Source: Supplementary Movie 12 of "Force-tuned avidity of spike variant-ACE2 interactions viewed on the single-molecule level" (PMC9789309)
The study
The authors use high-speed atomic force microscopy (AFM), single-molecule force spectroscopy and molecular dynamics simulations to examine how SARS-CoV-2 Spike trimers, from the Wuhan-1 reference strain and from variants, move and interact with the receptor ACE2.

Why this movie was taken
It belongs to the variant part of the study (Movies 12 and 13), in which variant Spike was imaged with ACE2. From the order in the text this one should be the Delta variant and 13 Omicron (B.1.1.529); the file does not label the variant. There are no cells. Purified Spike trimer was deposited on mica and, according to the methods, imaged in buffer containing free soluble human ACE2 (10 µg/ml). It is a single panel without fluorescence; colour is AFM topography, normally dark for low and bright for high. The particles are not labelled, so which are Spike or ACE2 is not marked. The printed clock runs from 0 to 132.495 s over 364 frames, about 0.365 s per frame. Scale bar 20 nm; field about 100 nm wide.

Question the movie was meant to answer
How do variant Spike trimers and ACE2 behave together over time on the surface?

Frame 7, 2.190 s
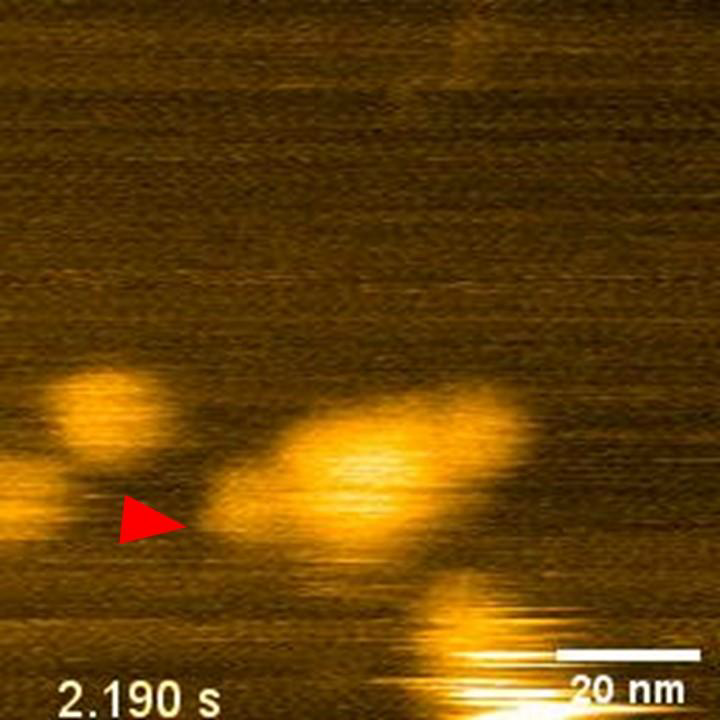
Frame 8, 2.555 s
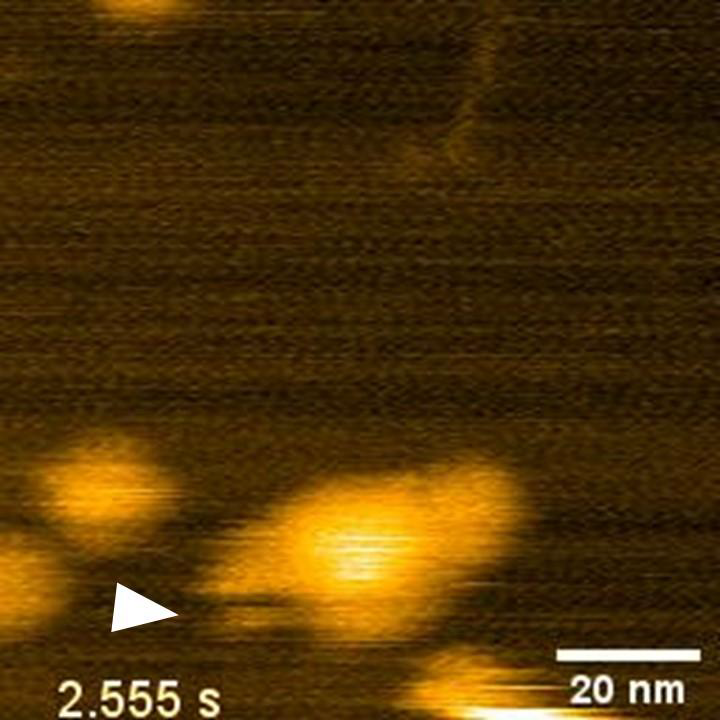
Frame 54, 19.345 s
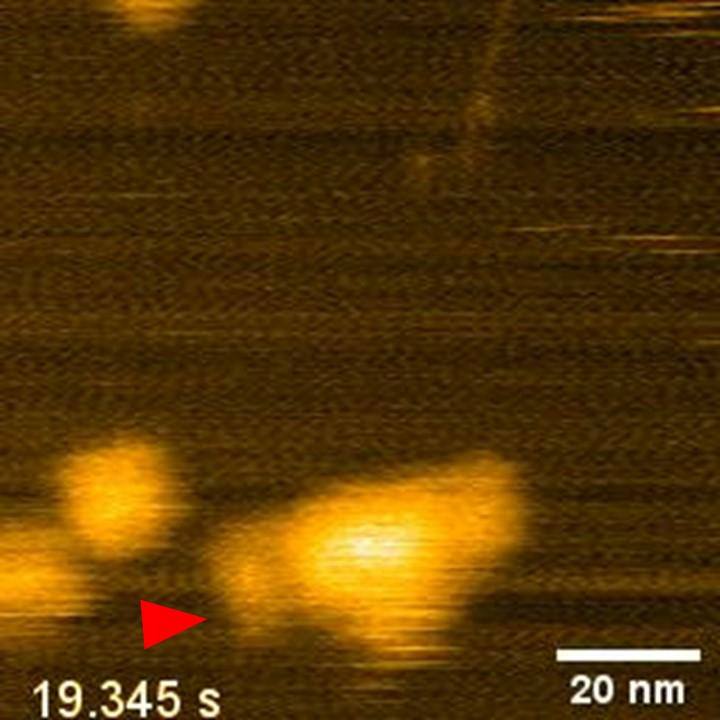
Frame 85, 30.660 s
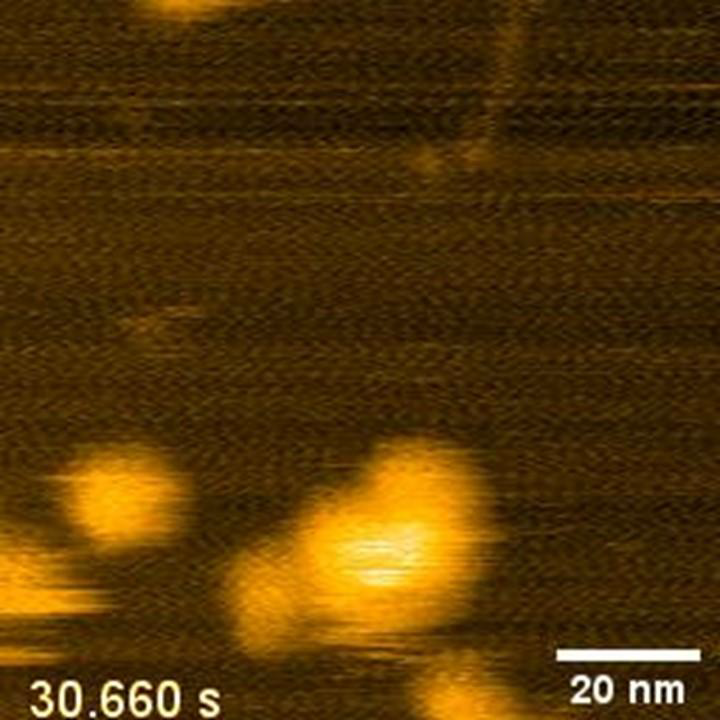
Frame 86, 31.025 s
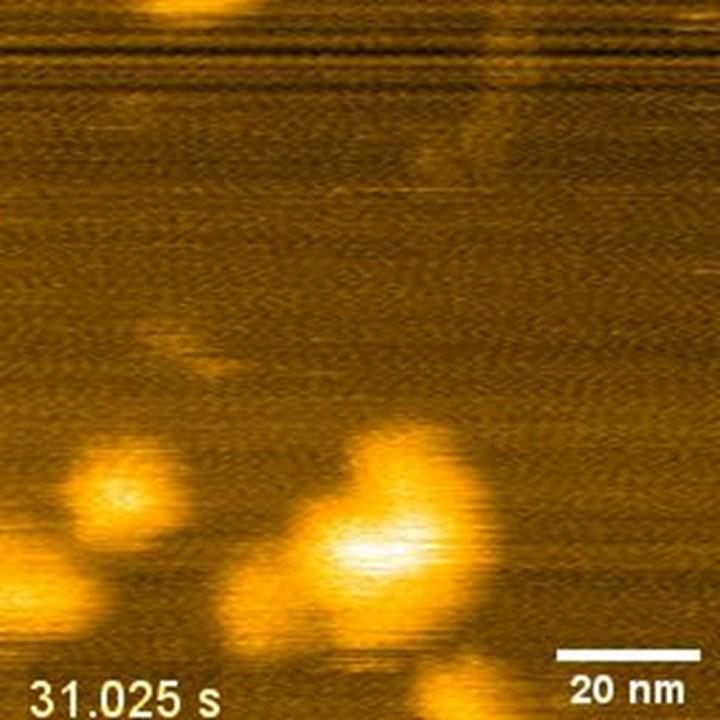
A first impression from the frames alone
Several scans marked as ACE2 release look like one tethered arm swinging to a second position. Seen: around 1.460, 5.110, 41.245 and 77.745 s the low flank site empties while a lobe or corner appears higher on the same flank, and the authors' arrowhead is white. At 86.140-87.600 s a similar excursion (lobe up beside the opposite arm at 86.870 s, low again by 87.600 s) is resolved scan by scan and carries no white mark. Established: at about 100 nM ACE2, a new receptor from solution should take tens of seconds, not one scan. Inference: part of the apparent release and re-attachment is a hinge motion of S1, with or without retained ACE2, so dissociation counted from empty sites would be overestimated.

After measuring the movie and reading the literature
Three apparent receptor losses are a swinging arm
In one high-speed AFM movie taken as Delta Spike with ACE2, three of the seven white-marked scans on one flank show a lobe that has moved along the flank with no measurable loss of material, a motion that receptor-free Spike also makes.

Three things are untested: whether the moving arm carries ACE2, what wash-out would do, and whether the tip drives the motion.

A Spike trimer, Delta by the paper's order and Supplementary Fig. 15b, lies beside a smaller rounded particle in buffer with ACE2. Arrowheads at its arms change between red, white and orange. The first reader proposed that some white-marked scans show one tethered arm moving to a second place.

That holds for three of seven white marks on this flank: frames 15, 114 and 214. Frame 5 is ambiguous, losing volume at the edge of noise without a matching gain. Frames 8, 9 and 31 are not swings. Arm-up frames 16 and 137 carry orange and red, so the unkeyed colours do not simply report an empty or filled low site.

The movement is real. In five episodes the low lobe goes while a lobe appears higher, the arm turning by 10-25 deg, then it returns. Over 20 frames the flank changed by +1.9 +/- 2.1 and the particle by +0.9 +/- 2.6. Selecting frames by angle alone gives +4.7 +/- 2.7 and +4.2 +/- 3.4. A digitally erased lobe costs about 34 and is detected in 98% of frames.

Receptor-free Spike moves likewise in two of three movies opened: 3 and 14, but hardly 17. The paper plots Delta arms turning by a mean near 12 and up to about 85 deg per frame, and its kinetics make release and re-binding within 0.4 s improbable.

The result does not generalise. In Movie 13, the other variant movie with ACE2, white marks I viewed sit mostly at streaks or thin gaps near an arm tip, and my low-high transfer measure was not reproduced in Movies 13, 14 or 17 (core tracking was poor in 14). Reach overlaps with and without receptor. ACE2 hopping between sites would also conserve volume, and episode 214-218 may be rotation of the whole trimer (right arm -22 deg).

Nor does it overturn a published number. The paper takes rates from force spectroscopy and SPR and cites this movie for stable attachment, which a swing without loss would support.

Verdict: a known arm motion, already measured by the source paper, accounts for three marked scans of one particle. It is a caution against reading an empty site in one scan as unbinding, and modest in novelty.

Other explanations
1. True ACE2 release and re-binding within a scan: about 4% for frames 15, 114, 214 (no volume loss; slow kinetics). Open for frame 5 and not addressed for tip-gap marks.
2. ACE2 hopping, or a bound ACE2 dimer pivoting, between sites on the same trimer: about 8%. Conserves volume, so not excluded; not needed, since receptor-free arms swing.
3. Rotation of the whole trimer: right arm changes +2, -1, -5, -22, +18 deg while the left changes -23, -10, -22, -25, -23. Episode 214-218, which includes one of the three white frames, fits joint rotation as well as a hinge; the other four do not. About 8% overall.
4. Tip-driven movement or raster smear: cannot be excluded as cause. The paper states no noticeable dragging. It leaves the result that the lobe moved.
5. Gain or display artefact: not supported, the neighbour is steady.

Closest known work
Nearest: PMC9789309 (opened, source). Same: measured arm swings of receptor-free Spike, including Delta. Different: it does not ask whether white-marked scans with ACE2 are such swings. PMC13528683 (opened, passages): HS-AFM of ten Spike types, about 20 deg per 160 ms frame for Wuhan-1; same motion, no ACE2-release volume test in the passages read. Abstracts only: PMC13324612 (cryo-EM of ACE2-bound Spike states), PMC8963877 (smFRET of RBD motion), PMC8406658 (force-induced RBD rotation). What is left as new: the volume-conservation result for three marked scans of one particle.

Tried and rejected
Corrections to my first version: 20 excursion frames, not 22; swing 10-25 deg, not 25-40; receptor-free swings in 2 of 3 movies, not 2 of 2.
Results that went against or did not help: low and high sectors are not anticorrelated in quiet frames (r = +0.12). Movie 13 total volume in 50 automatically found white frames changed by -0.2% on average (quiet SD 4.5%, lowest about -10%), so no large particle is lost on average; but the arrow list there is incomplete (frames 35 partly and 181 were seen with a white mark outside the accepted area), a small tip loss would be missed, and the frames viewed are not swings. Automatic excursion counts in Movie 14 (30 in 206) are inflated by core jumps (step SD about 23 px). Low-high correlation there was only -0.14, and +0.05 in Movie 13 and +0.27 in Movie 17, so the transfer measurement itself did not reproduce outside Movie 12. Reach did not separate receptor-free from receptor-containing movies. Early arrow detection failed on orange particles. Frames after 285 left out because the arm drifts across the sector boundary.

